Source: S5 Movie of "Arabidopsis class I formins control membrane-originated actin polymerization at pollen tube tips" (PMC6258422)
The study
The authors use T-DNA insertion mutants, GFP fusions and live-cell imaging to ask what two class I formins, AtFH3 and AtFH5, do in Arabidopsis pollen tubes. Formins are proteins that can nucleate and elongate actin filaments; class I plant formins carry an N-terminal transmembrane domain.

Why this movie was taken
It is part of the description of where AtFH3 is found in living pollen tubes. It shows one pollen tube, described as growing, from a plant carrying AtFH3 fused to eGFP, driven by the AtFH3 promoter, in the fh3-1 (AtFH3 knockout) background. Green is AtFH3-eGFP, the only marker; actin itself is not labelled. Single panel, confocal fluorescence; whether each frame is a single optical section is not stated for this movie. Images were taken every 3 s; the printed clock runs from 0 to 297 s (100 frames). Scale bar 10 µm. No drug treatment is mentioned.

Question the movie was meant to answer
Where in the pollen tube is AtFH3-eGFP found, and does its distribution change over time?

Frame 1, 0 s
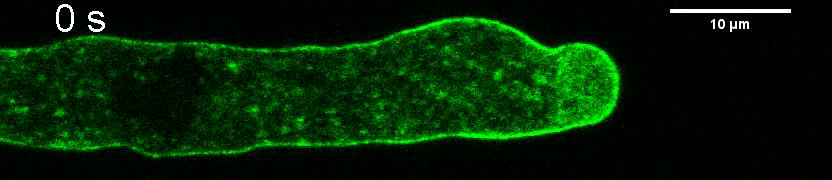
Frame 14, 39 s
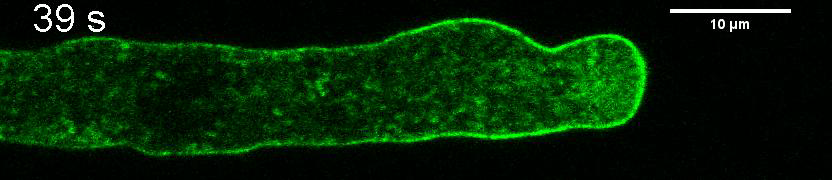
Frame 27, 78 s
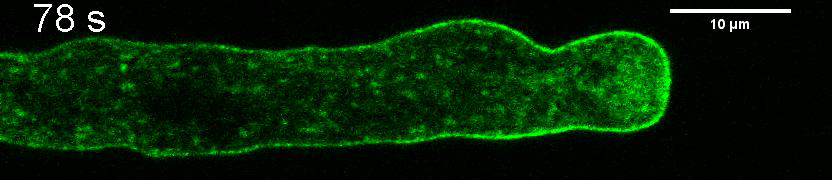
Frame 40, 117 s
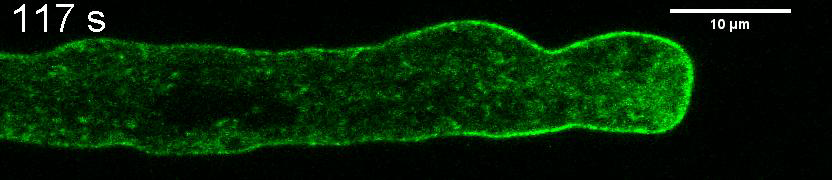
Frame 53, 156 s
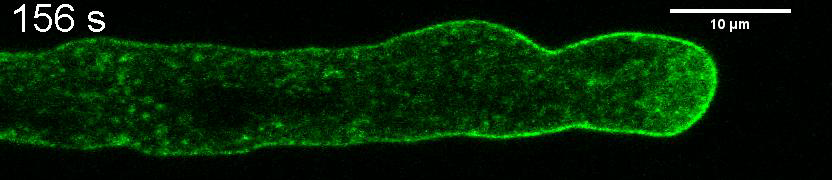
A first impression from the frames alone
A large marker-free organelle first lags the tip, then outruns it, changing from a broad patch to a lens as it moves. Seen: until about 78 s the region is a broad patch across much of the tube and moves forward less than the apex. From about 93-117 s it is a long lens lying off-centre toward the flank opposite the bulge, and it then moves faster than the tip, even as growth slows after 252 s. Its front and rear edges advance unequally, so it stretches and shortens. Inference: its transport is not set by tip advance. The change in speed comes with its shift toward the flank where the notes saw forward-moving puncta, so it may have entered a forward lane. Known: pollen tube organelles, including the vegetative nucleus and vacuoles, move on the cytoskeleton.

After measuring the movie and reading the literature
Pollen tube dark body lags, then catches tip
In one pollen tube a large unlabelled body, probably the nucleus of the tube cell or a vacuole, first fell behind the growing tip and later moved faster than it while its visible section became longer and narrower, which looks like one more example of the uneven organelle movement already described in pollen tubes.

Three tests this claim needs cannot be run on this movie: a nuclear or vacuolar marker, a z-stack, and a second tube. Everything below concerns one body in one tube.

A growing pollen tube must bring its nucleus and other large organelles along behind the tip. Here a large body excluding AtFH3-eGFP can be followed for five minutes as one continuous dark band.

The two-phase motion is real in the imaged plane. At three thresholds the body moves at 1.1-2.2 um/min during the first 78 s, while the tip grows at 3.2; after 240 s it moves at 6.2-6.8 while the tip slows to 1.8. Tracking without a threshold agrees: the body beats the tip in 1 of 7 windows before 100 s and 9 of 10 from 160 s. The first reader dated overtaking too early: near 93-150 s the body roughly keeps pace. The gap to the tip grows from 37.7 to 39.7 um, then falls to 32.9; the section lengthens from about 7 to 11 um, narrows and moves about 2 um sideways. The wall stays fixed along the axis. Without volume data, narrowing may partly be tilt.

So transport is not locked to tip advance over minutes. Entry into a forward lane as the cause is weaker. Flow on the lower flank is forward in all four windows from 78 s, and mostly backward in the upper lane ahead. But when the lane is fastest (about 23 um/min, 120-177 s) the body is near tip speed; the shift to midline was mostly complete by 81 s, before the speed-up; and the speed-position correlation falls from 0.83 to 0.18 after detrending. Late flow speed resembles body speed, which fits the idea but does not show cause.

Its position fits the vegetative nucleus, published at 42.2 +/- 12.0 um behind the tip, and an excluded body follows it. Against this, the section is shorter than the published nucleus and the follower is as large as the leader, so a vacuole is nearly as likely. Unmarked excluded bodies also appear in the paper's stills. No opened movie gives a testable repeat: in S6 similar bodies are cropped.

The source paper does not discuss the body; Fig 4B reproduces this movie for localisation only, and S3 Fig shows the line is rescued. Nuclei in pollen tubes are already known to move forward, pause, reverse and deform, in relation to streaming. I call this a single real example of a known kind. A nuclear dye plus tonoplast marker with z-stacks in many tubes would settle identity and test the lane idea.

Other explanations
(1) Vacuole, about 40%: fits lobed shape and an equally large second body; FM4-64-negative dark bodies occur in source S6 Fig A and round vacuole-like ones after LatB in S5 Fig. Nothing here excludes it.
(2) Tilt or drift through focus, about 10% as the whole explanation, likely as a contributor to apparent shape, width and section area. Against: both edges travel 18-21 um, texture tracking without a threshold agrees, walls stay fixed. For: no z-stack; the follower enters and leaves the section.
(3) Entry into a forward lane triggers the speed-up (first reader), about 20%. For: flow along the lower flank beside the body is forward from 78 s on in 4 of 4 later windows (8.3 [5.0,10.8], 23.1 [18.2,27.3], 6.6 [5.0,9.9], 8.3 [5.0,9.9] um/min); upper-lane flow ahead of the body is backward with intervals excluding zero in 3 of 5 windows. Against: body speed does not follow lane speed: at 120-177 s the lane is fastest (23) but the body near tip speed (3-5); most of the shift to the midline (-0.87 -> +0.17 um) precedes 81 s while smoothed speed stays near 2 um/min until after 99 s; r = 0.83 of speed with offset falls to 0.18 after removing the time trend. Late (180-294 s), lower-flank flow (6.6-8.3) is close to body speed (5-6.6), as sharing would predict, but bright structures at the body may be carried by it. Before 78 s lower-flank flow is unresolved (-3.3 [-6.6,3.3]).
(4) Threshold or bleaching artefact: rejected.

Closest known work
Nearest: PMC11211427 (opened): Arabidopsis VN with H2B-GFP moves forward, pauses and reverses; tip distance 42.2 +/- 12 um; direction and velocity correlate with surrounding streaming; VN deforms; kinesin and microtubules restrain drift. Same: fluctuating gap, reshaping, relation to flow. Left as new: only one 3 s-sampled record in which an unlabelled body shifts sideways, narrows and overtakes a slowing tip. PMC7921805 (opened): stop-go sperm-cell transport, far slower; different cargo. PMC7529407 (opened): VN stretched, about 65 um from tip on average, LINC-dependent; mean distance rather than minute-scale change. PMC10346980 (not opened, abstract): lipid droplets move by actomyosin. PMC8222917 (not opened, abstract): irregular vegetative nuclei.

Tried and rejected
Raw puncta correlation on the lower flank (1.7-5 um/min) was contaminated by the static wall; redone without static signal, with a synthetic-shift control recovering +3.3, -8.3, +13.2 um/min, then bootstrapped. Flow beside the body on the upper flank is unresolved in 4 of 5 windows, lower flank unresolved before 78 s. Bootstrap resamples frame pairs, treats them as independent. Peaks are broad and fast puncta may be aliased at 3 s. Lateral shift as cause: not supported. Stage drift, repeated frames, threshold and bleaching: rejected. Follower speed: unreliable, enters and leaves section. S6 repeat: cropped. Could not be run: identity, focus/volume, drug and genotype tests.

